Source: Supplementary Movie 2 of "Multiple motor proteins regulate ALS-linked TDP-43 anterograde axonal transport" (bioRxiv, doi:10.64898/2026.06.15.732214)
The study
The authors film GFP-tagged cargoes in axons of neurons derived from H9 human embryonic stem cells. They compare TDP-43, an RNA-binding protein linked to ALS, with three well-studied cargoes: Rab5, synaptophysin and APP.

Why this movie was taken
It is the Rab5 example, one of the reference cargoes. Neurons were transfected with GFP-Rab5 (Rab5 is an endosomal protein) and filmed live 48 h later, at day 40 in culture, without drug treatment or disease mutation. There is one panel. The signal is GFP; colours appear to code intensity (dark blue low, green to yellow high), but the paper does not state this. Analysed movies were rotated to put the cell body side left and the axon terminal side right. Confocal, 63x, 4 frames per second, 240 frames, 60 s. The red bar is 10 µm, according to the file name.

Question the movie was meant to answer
Do Rab5-positive particles move along the axon, and if so, in which direction and how steadily?

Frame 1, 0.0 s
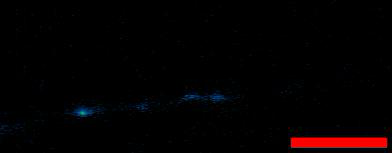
This stretch of axon belongs to a human stem-cell-derived neuron and carries GFP-Rab5, a small GTPase that in its GTP-bound form sits on early endosomes and recruits effectors for tethering, fusion and sorting of endocytosed membrane. In axons generally, microtubules point their plus ends toward the terminal, so kinesins pull cargo outward and dynein pulls it back to the cell body. Early endosomes can bind both motors, and in other neurons they often pause, reverse or move in short runs, with dynein-driven return frequently prominent. The recording asks which of these behaviours Rab5 particles show here, in untreated, non-mutant neurons.

At the start, the axon holds one strongly labelled Rab5 particle on the cell-body side, and about 11–14 µm farther toward the terminal a pair of weaker accumulations roughly 2.5 µm apart, with fainter signal between and at the proximal edge. The bright particle is probably an endosome, or several clustered below the resolution limit, carrying more GFP-Rab5 than the others. The faint signal could be small endosomes, out-of-focus ones, or soluble cytosolic Rab5, and because the GFP-Rab5 is introduced by transfection, brightness need not reflect native Rab5 levels. One frame cannot reveal motion, so direction and steadiness remain open.

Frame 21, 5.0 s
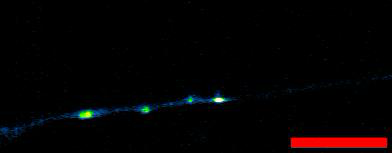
The Rab5 particles stay essentially in place over these five seconds. Four are now clear along the axon: the proximal one, another about 6 µm farther toward the terminal, and the distal pair. Each lies within roughly half a micrometre of where its signal was at the start, whereas a motor-driven run at about 1 µm/s, typical of other axons, would have covered several micrometres. They are probably paused endosomes, perhaps tethered or with opposing motors balanced, though five seconds cannot separate a pause from lasting immobility.

All dim together until about 2.5 s and then brighten together, which fits the axon drifting through focus better than Rab5 recruitment. The earlier brightness ranking was therefore unreliable, since the most distal particle now rivals or exceeds the proximal one, and the faint mid-axon signal includes a discrete particle. Weak GFP-Rab5 signal now traces the shaft between and beyond them, probably cytosolic protein plus unresolved vesicles. The proximal particle broadens between 4.2 and 5.0 s, possibly neighbouring endosomes or a small displacement.

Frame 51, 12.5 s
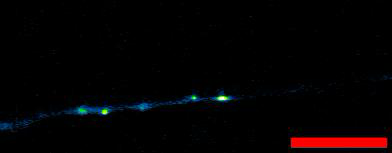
Rab5 endosomes now move, and in both directions. A small carrier leaves the fainter site of the distal pair at about 5 s and runs without a break toward the cell body, covering about 16 µm by 12.0 s. It can be followed almost frame by frame and speeds up, from roughly 1.5 µm/s at first to 2.2 and then 3 µm/s, passing the middle and proximal particles without stopping. That is dynein-like transport along microtubules, though no motor is labelled; fast Rab5 movements in mouse hippocampal axons average about 1.9 µm/s (PMC6385319).

The broad proximal particle resolves into two, confirming that its earlier widening was more than flicker. The brighter partner advances toward the terminal until they lie about 2.3 µm apart near 10 s, then nearly halts. This could be a kinesin-assisted step after two clustered endosomes separate, or fission of one. Between the proximal and middle particles a much fainter spot probably moves about 1 µm toward the cell body, then turns back by 8.5 s.

The brightest distal particle stays put, and a spot stands at the departure site again from about 8.5 s. The earlier immobility was therefore a pause for at least some particles.

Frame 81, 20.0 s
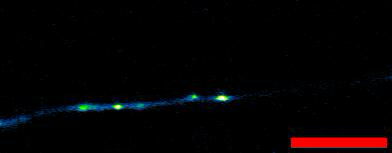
A second small Rab5 carrier runs toward the cell body while the larger endosomes make short, slow moves. It appears about 1.5–2 µm on the cell-body side of the proximal endosome at 13.0 s and reaches the edge of the view by 15.8 s, covering nearly 7 µm at about 2.5 µm/s. The earlier fast run was therefore not an isolated event, and dynein again fits the direction and speed. Where this carrier started is hidden by the brighter cluster.

The brighter partner of the proximal pair resumes its journey toward the terminal after a pause. Its separation from its neighbour holds near 2.3 µm until 15 s, widens to about 3.8 µm by 18.8 s, then stops growing. That is roughly 0.4 µm/s, several times slower than the fast carriers. Pause, short advance and renewed pause fit an endosome whose kinesin engages only briefly, or pulls against dynein or a tether; motors are not labelled, so this remains a guess.

The middle particle creeps about 0.5 µm toward the cell body by 17 s, while the distal pair keeps its place, so neither displacement is drift of the whole axon. Its changes in brightness are more likely focus than Rab5 binding and release.

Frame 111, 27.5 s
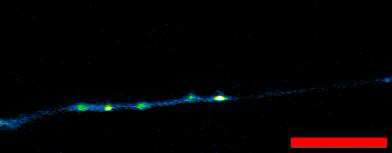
The terminal-directed Rab5 endosome of the proximal pair reverses. Between 20.0 and 21.2 s it steps back toward the cell body by about 0.7–0.8 µm, an average of about 0.6 µm/s, then parks again. Its gap to the proximal neighbour shrinks from nearly 3.8 to 2.9 µm while its gap to the middle particle widens, so this is not merely the small shift of the whole axon. The endosome has now paused, advanced and retreated, behaviour expected if kinesin and dynein share one cargo and the balance between them tips. Brief dynein dominance is the likeliest cause, though recoil on an elastic tether could also produce so short a return.

The proximal and distal particles stay parked. All dim by 25.0 s and recover together by 26.2 s, again best explained by focus, so Rab5 recruitment cannot be inferred from the brighter middle particle.

As the signal recovers, a small Rab5 endosome appears at the terminal-side limit of the view, some 18 µm beyond the brightest distal endosome. From about 26.5 to 27.5 s it moves roughly 0.4 µm toward the cell body, too little yet to tell a run from a wobble.

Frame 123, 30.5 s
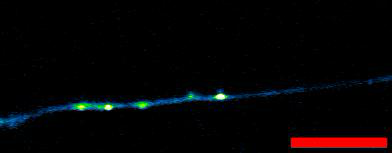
A small Rab5 endosome travels toward the cell body along the distal axon while the large endosomes stay parked. Since 27.5 s it has moved in from the terminal-side limit of the view by nearly 2 µm, at roughly 0.6 µm/s, advancing steadily past places where no spot stood before. It therefore is transport rather than refocusing, in the direction expected of dynein but several times slower than the two earlier runs.

A fainter spot about 3 µm terminal-ward of the middle particle at 28.2 s comes closer in successive frames and joins the edge of that particle by 29.5 s. If these sightings are one endosome, it moves at about 2 µm/s; whether it stops there, passes or fuses cannot be seen.

The endosome that reversed earlier does not resume travel, so its pause has lasted about nine seconds. The middle and distal particles keep their spacing to within about 0.2 µm. Tethering, balanced motors or motors detached from the microtubule could each hold them. The proximal pair, middle particle and shaft brighten together by 30.5 s, so focus remains a likelier explanation than new Rab5 recruitment.

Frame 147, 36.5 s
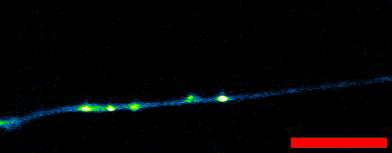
Two Rab5 endosomes now move toward the cell body, at different paces. The small one in the distal axon continues to about 34.5 s, having covered some 5 µm since it came into view, at about 0.7 µm/s in this stretch. It then parks about 13 µm terminal-ward of the brightest distal endosome, so even this steady run ends in a pause.

The middle endosome creeps more slowly. Its gap to the proximal pair's terminal-side partner narrows from about 3.6 to 2.5 µm while its distance from the brightest distal particle widens by about 1 µm. The approach averages about 0.2 µm/s and is uneven, fastest over the last two seconds. Dynein working against a tether or opposing kinesin could produce this halting progress, but passive dragging by neighbouring structures is also possible.

The proximal endosome meanwhile drifts steadily the other way, nearly 0.5 µm toward the terminal, and the partner and brightest distal particle follow by 0.2–0.3 µm, so drift of the whole axon cannot explain the middle endosome's approach. The partner makes no new run, extending its pause to about 15 s.

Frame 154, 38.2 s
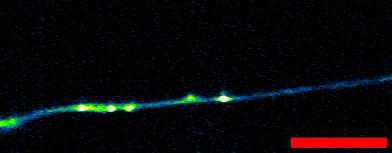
The middle Rab5 endosome goes on creeping toward the cell body, and the proximal endosome now moves the same way. The middle one covers about 0.5 µm in 1.75 s and the proximal one about 0.4 µm, roughly 0.2–0.3 µm/s, while the partner between them and the brightest distal particle barely move. The gap from the proximal endosome to its partner therefore widens from about 2.7 to 3.0 µm, and the middle endosome closes to about 2 µm from that partner, so this is not drift of the whole axon.

For the proximal endosome this is a return: it had drifted nearly 0.5 µm toward the terminal over the preceding seconds and now gives most of that back. Relaxation on a tether, or a brief turn in favour of dynein, could do this. Similar pace over so short a time could be chance, or both endosomes could ride a shared moving structure such as a sliding microtubule; the movie cannot show such a link.

Patchy Rab5 signal still bridges the proximal pair, without a traceable carrier. The jump in brightness at 38.2 s also lifts the empty background, so it does not report Rab5 recruitment.

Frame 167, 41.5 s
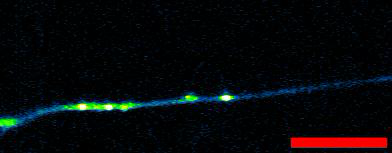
The Rab5 cluster tightens in a brief shift toward the cell body, then parks. The partner, which stayed put while its neighbours crept, now moves about 0.2 µm and the middle endosome about 0.5 µm, most of it within the first second. The proximal endosome has stopped, so its gap to the partner returns from about 3.0 to 2.8 µm, not far from its spacing before the creep.

The partner's small, late step could mean that the endosomes are loosely linked, perhaps through shared membrane or cytoskeleton, so that one lags and is then pulled along; separate short dynein-driven steps remain possible, and the movement is too small to choose between them.

Rab5 signal still bridges the proximal pair. It also extends terminal-ward from the middle endosome and, by 41.5 s, cell-body-ward from the proximal one, probably small endosomes or tubules, though no carrier can be tracked. The small endosome that came in from the terminal side also stays parked. The distal pair separates by about 0.3 µm, mostly in the last second, too small and recent to call transport.

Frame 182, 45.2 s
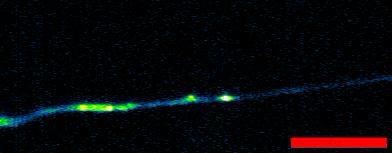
The large Rab5 endosomes are parked again: the slow creep toward the cell body has stopped, and none makes a directed run. The proximal endosome, its partner and the middle one keep their spacing to within about 0.2 µm, so the last catch-up shift left them in a stable arrangement for roughly six seconds. That favours renewed tethering or balanced motors over continuous slow transport. The slight separation of the distal pair noted at 41.5 s does not continue; their gap merely wavers, so it was probably not transport.

The small endosome that had come in from the terminal side may start back. The faint spot at its parking place is replaced between about 42 and 45 s by one roughly 1 µm closer to the terminal, which would be about 0.4 µm/s, but the signal is near the level of the shaft.

The Rab5 signal extending cell-body-ward from the proximal endosome recedes, mostly by 42.8 s, but cannot be followed as one carrier. The accumulation at the cell-body end of the view also draws back by about 0.4 µm, perhaps slow movement toward the cell body, although general dimming of the axon would shrink its apparent edge too.

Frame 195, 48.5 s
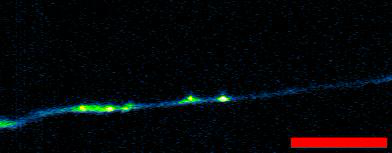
The large Rab5 endosomes stay parked, while a small carrier perhaps reaches the middle one from the terminal side. A faint spot about 4 µm terminal-ward of the middle endosome near 44.8 s is seen successively closer until about 46.5 s, and by 47 s the terminal-side edge of that endosome brightens as a separate part. If these sightings are one vesicle, it moves toward the cell body at roughly 1–1.5 µm/s, as a dynein-driven carrier would, and then stops beside the endosome or fuses with it.

Faint patches on the shaft on the cell-body side of the proximal endosome also seem to come closer to it up to 47.0 s, which could be a vesicle moving toward the terminal. They are no more aligned than the fluctuating shaft signal would give by chance, so that run cannot be claimed.

The proximal endosome and its partner remain about 2.9 µm apart, and the brightest distal endosome shifts only 0.2–0.3 µm cell-body-ward. Rab5 accumulation at the cell-body end extends terminal-ward again by about 0.5 µm, so its earlier retreat was probably not sustained transport.

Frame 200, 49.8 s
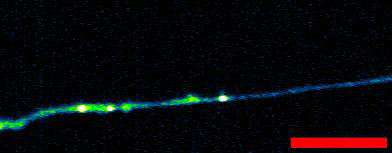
The Rab5 endosomes stay parked for another 1.25 s. The proximal endosome, its partner, the middle one and the brightest distal endosome all hold position to within about 0.1–0.2 µm, so the cluster has made no directed run for roughly eight seconds. Tethers or balanced motors still explain this best.

Rab5 signal strengthens along the shaft on both sides of the cluster and in the proximal endosome, in abrupt steps just after 48.5 s and at 49.8 s, over many micrometres at once. That is too fast and too broad for one travelling vesicle, and focus or detector fluctuation is likelier than Rab5 recruitment. A faint patch recurs about 4 µm cell-body-ward of the proximal endosome without advancing, which gives the doubtful terminal-directed carrier there no support.

The weaker distal particle keeps a faint tail pointing toward the cell body, perhaps a tubule or adjoining small endosomes, though nothing visibly leaves it.

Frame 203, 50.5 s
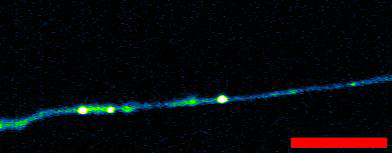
Small Rab5 structures brighten in the stretch of axon beyond the brightest distal endosome. By 50.2 s one compact spot stands out about 14 µm terminal-ward of that endosome, with a fainter patch roughly halfway along, and both persist at 50.5 s. The compact spot lies only about 1 µm beyond the place where the small endosome that came in from the terminal side had parked, so it is probably that endosome or a neighbour, and the halfway patch has been faintly present for about twenty seconds. Neither shifts more than about 0.3 µm between sightings. The shaft around them brightens too, so they are coming into better focus rather than arriving.

The large endosomes remain parked, with the proximal one and its partner still about 2.9 µm apart. The Rab5 signal along the shaft next to the proximal endosome falls back, supporting focus or detector fluctuation as the cause of its earlier jump. The weaker distal particle dims while its bright neighbour does not, perhaps because the axon tilts slightly through focus, so Rab5 loss cannot be inferred.

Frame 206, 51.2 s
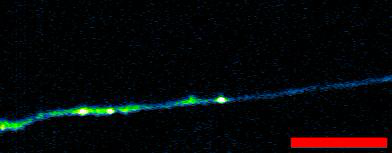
The Rab5 endosomes stay parked, and the small structures beyond the brightest distal endosome show no transport. Both keep their places to within about 0.3 µm through 50.8 s, the farther one fades by 51.0 s, and neither can be picked out by 51.2 s. They do not come closer to the cluster, so the farther one, probably the endosome that had arrived from the terminal side, has not resumed its journey. The shaft on both sides, the proximal pair and the brightest distal endosome dim with them, and only the accumulation at the cell-body end holds its brightness. A shift of focus along most of the axon explains this better than Rab5 dissociating within 0.75 s.

The proximal endosome and its partner remain about 2.9 µm apart, their bridging Rab5 signal intact. The middle endosome's signal stretches about 1 µm toward the terminal from 50.8 s, as it did near 41.5 s. A tubule or adjoining small endosome brought into focus is likely, but nothing separates from it.

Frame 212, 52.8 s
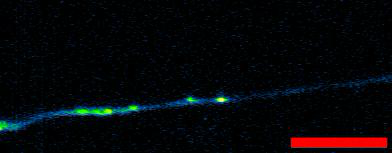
The middle Rab5 accumulation resolves into two parts, and the brighter part is now on its terminal side. Its signal, still stretched at 51.2 s, shows two spots about 1 µm apart at 52.0 s. By 52.5–52.8 s the cell-body-side spot has nearly faded, while the terminal-side one stands out compactly, nearly 3 µm from the partner. This supports the earlier suggestion of an adjoining small endosome or tubule. A short kinesin-driven step or fission could leave this arrangement, but the terminal-side spot hardly moves once resolved, so one of two neighbours leaving focus is at least as likely as transport.

The proximal endosome and brightest distal endosome stay parked, and the partner shifts only about 0.2 µm cell-body-ward in the last step, within localisation error. Rab5 signal still bridges the proximal pair without a traceable carrier. Most of the labelled axon dims by 52.8 s, so focus remains likelier than Rab5 dissociation.

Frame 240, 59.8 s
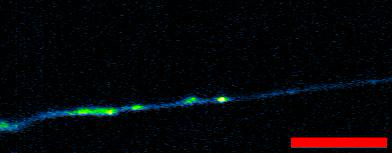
The large Rab5 endosomes end the recording parked. Over these seven seconds the proximal endosome, its partner and the brightest distal one hold position to within about 0.2 µm. The middle endosome settles about 0.3 µm terminal-ward, mostly by 55.0 s, and its cell-body-side neighbour does not clearly return. That small displacement is no sustained kinesin-driven run.

A faint Rab5 spot far beyond the distal endosomes may be moving toward the terminal. It lies about 15 µm beyond the brightest one at 54 s and nearly 1 µm farther by 58.5 s, and could be the small endosome seen earlier a little closer in, but it barely exceeds the shaft signal.

The weaker distal particle turns broad from 56.2 s, with a tail toward the cell body; no carrier can be followed away. Rab5 signal dims, then rises across several particles near 58 s and partly falls again, so focus or detector fluctuation remains likelier than recruitment.

Across the minute, small Rab5 endosomes make two fast runs and one slower run toward the cell body, while the larger ones take a few slow steps, with one reversal, between mostly long pauses, consistent with intermittent motor engagement or tethering.

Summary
Early endosomes carrying GFP-Rab5 are probably moved along axonal microtubules by kinesins toward the terminal and dynein toward the cell body, although the movie labels neither motor nor track. For the first 5 s they barely move. From 5 to 12 s one small carrier runs about 16 µm toward the cell body, speeding up from 1.5 to about 3 µm/s and passing parked endosomes. A second follows at 13–15.8 s at about 2.5 µm/s. A third enters from the terminal side near 26.5 s, moves about 5 µm toward the cell body at roughly 0.6–0.7 µm/s, and parks by about 34.5 s. The larger endosomes move less. The proximal accumulation resolves into two; one partner advances slowly toward the terminal, pauses, advances again from 15 to 18.8 s, then steps back about 0.7–0.8 µm by 21.2 s and parks. From about 31 to 39 s the middle endosome creeps toward the cell body at roughly 0.2–0.3 µm/s. After 41.5 s the large endosomes stay mostly parked. Shared brightness changes mostly reflect focus or detector fluctuation, so Rab5 recruitment or loss cannot be inferred.

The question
Rab5 particles do move along this axon, in both directions, but unsteadily. All three long runs (5–12 s, 13–15.8 s, 26.5–34.5 s) go toward the cell body and can be followed nearly frame by frame. Movement toward the terminal is slow and short; the partner's advance (15–18.8 s) and reversal (20.0–21.2 s) are its best evidence, because neighbouring endosomes keep their places. Fainter carriers nearing the middle endosome (28.2–29.5 s, 44.8–46.5 s) or drifting back toward the terminal far out on the axon (42–45 s and after 54 s) are uncertain, and a terminal-directed carrier at 45.2–47.0 s is not supported. The bias toward the cell body agrees with mouse hippocampal axons, where fast retrograde Rab5 movements far outnumber anterograde ones (PMC6385319), but one axon with so few particles cannot establish it here, nor identify the motors.

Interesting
1. Small, dim endosomes make the long runs while the large, bright ones mostly sit. The large ones may be clusters held by tethers or opposing motors. Confidence is high for the runs, low for the cause, since size cannot be separated from GFP-Rab5 level here. Endogenously tagged Rab5 with higher-resolution imaging would test this.

2. One endosome advances, pauses and reverses (5–21 s). It may carry both motors in shifting balance. Confidence is high for the reversal, low for the mechanism, since tether recoil could also return it. Acute dynein or kinesin inhibition, with the microtubules labelled, would test this.

3. Endosomes park for long periods at a few sites, a spot stands again at the departed distal site from about 8.5 s, and faint carriers seem to stop beside the middle endosome. These could be docking places, such as presynaptic swellings or actin patches. Confidence is low, because focus changes and Rab5 overexpression could contribute. Synaptic and actin markers with volumetric imaging would test this.

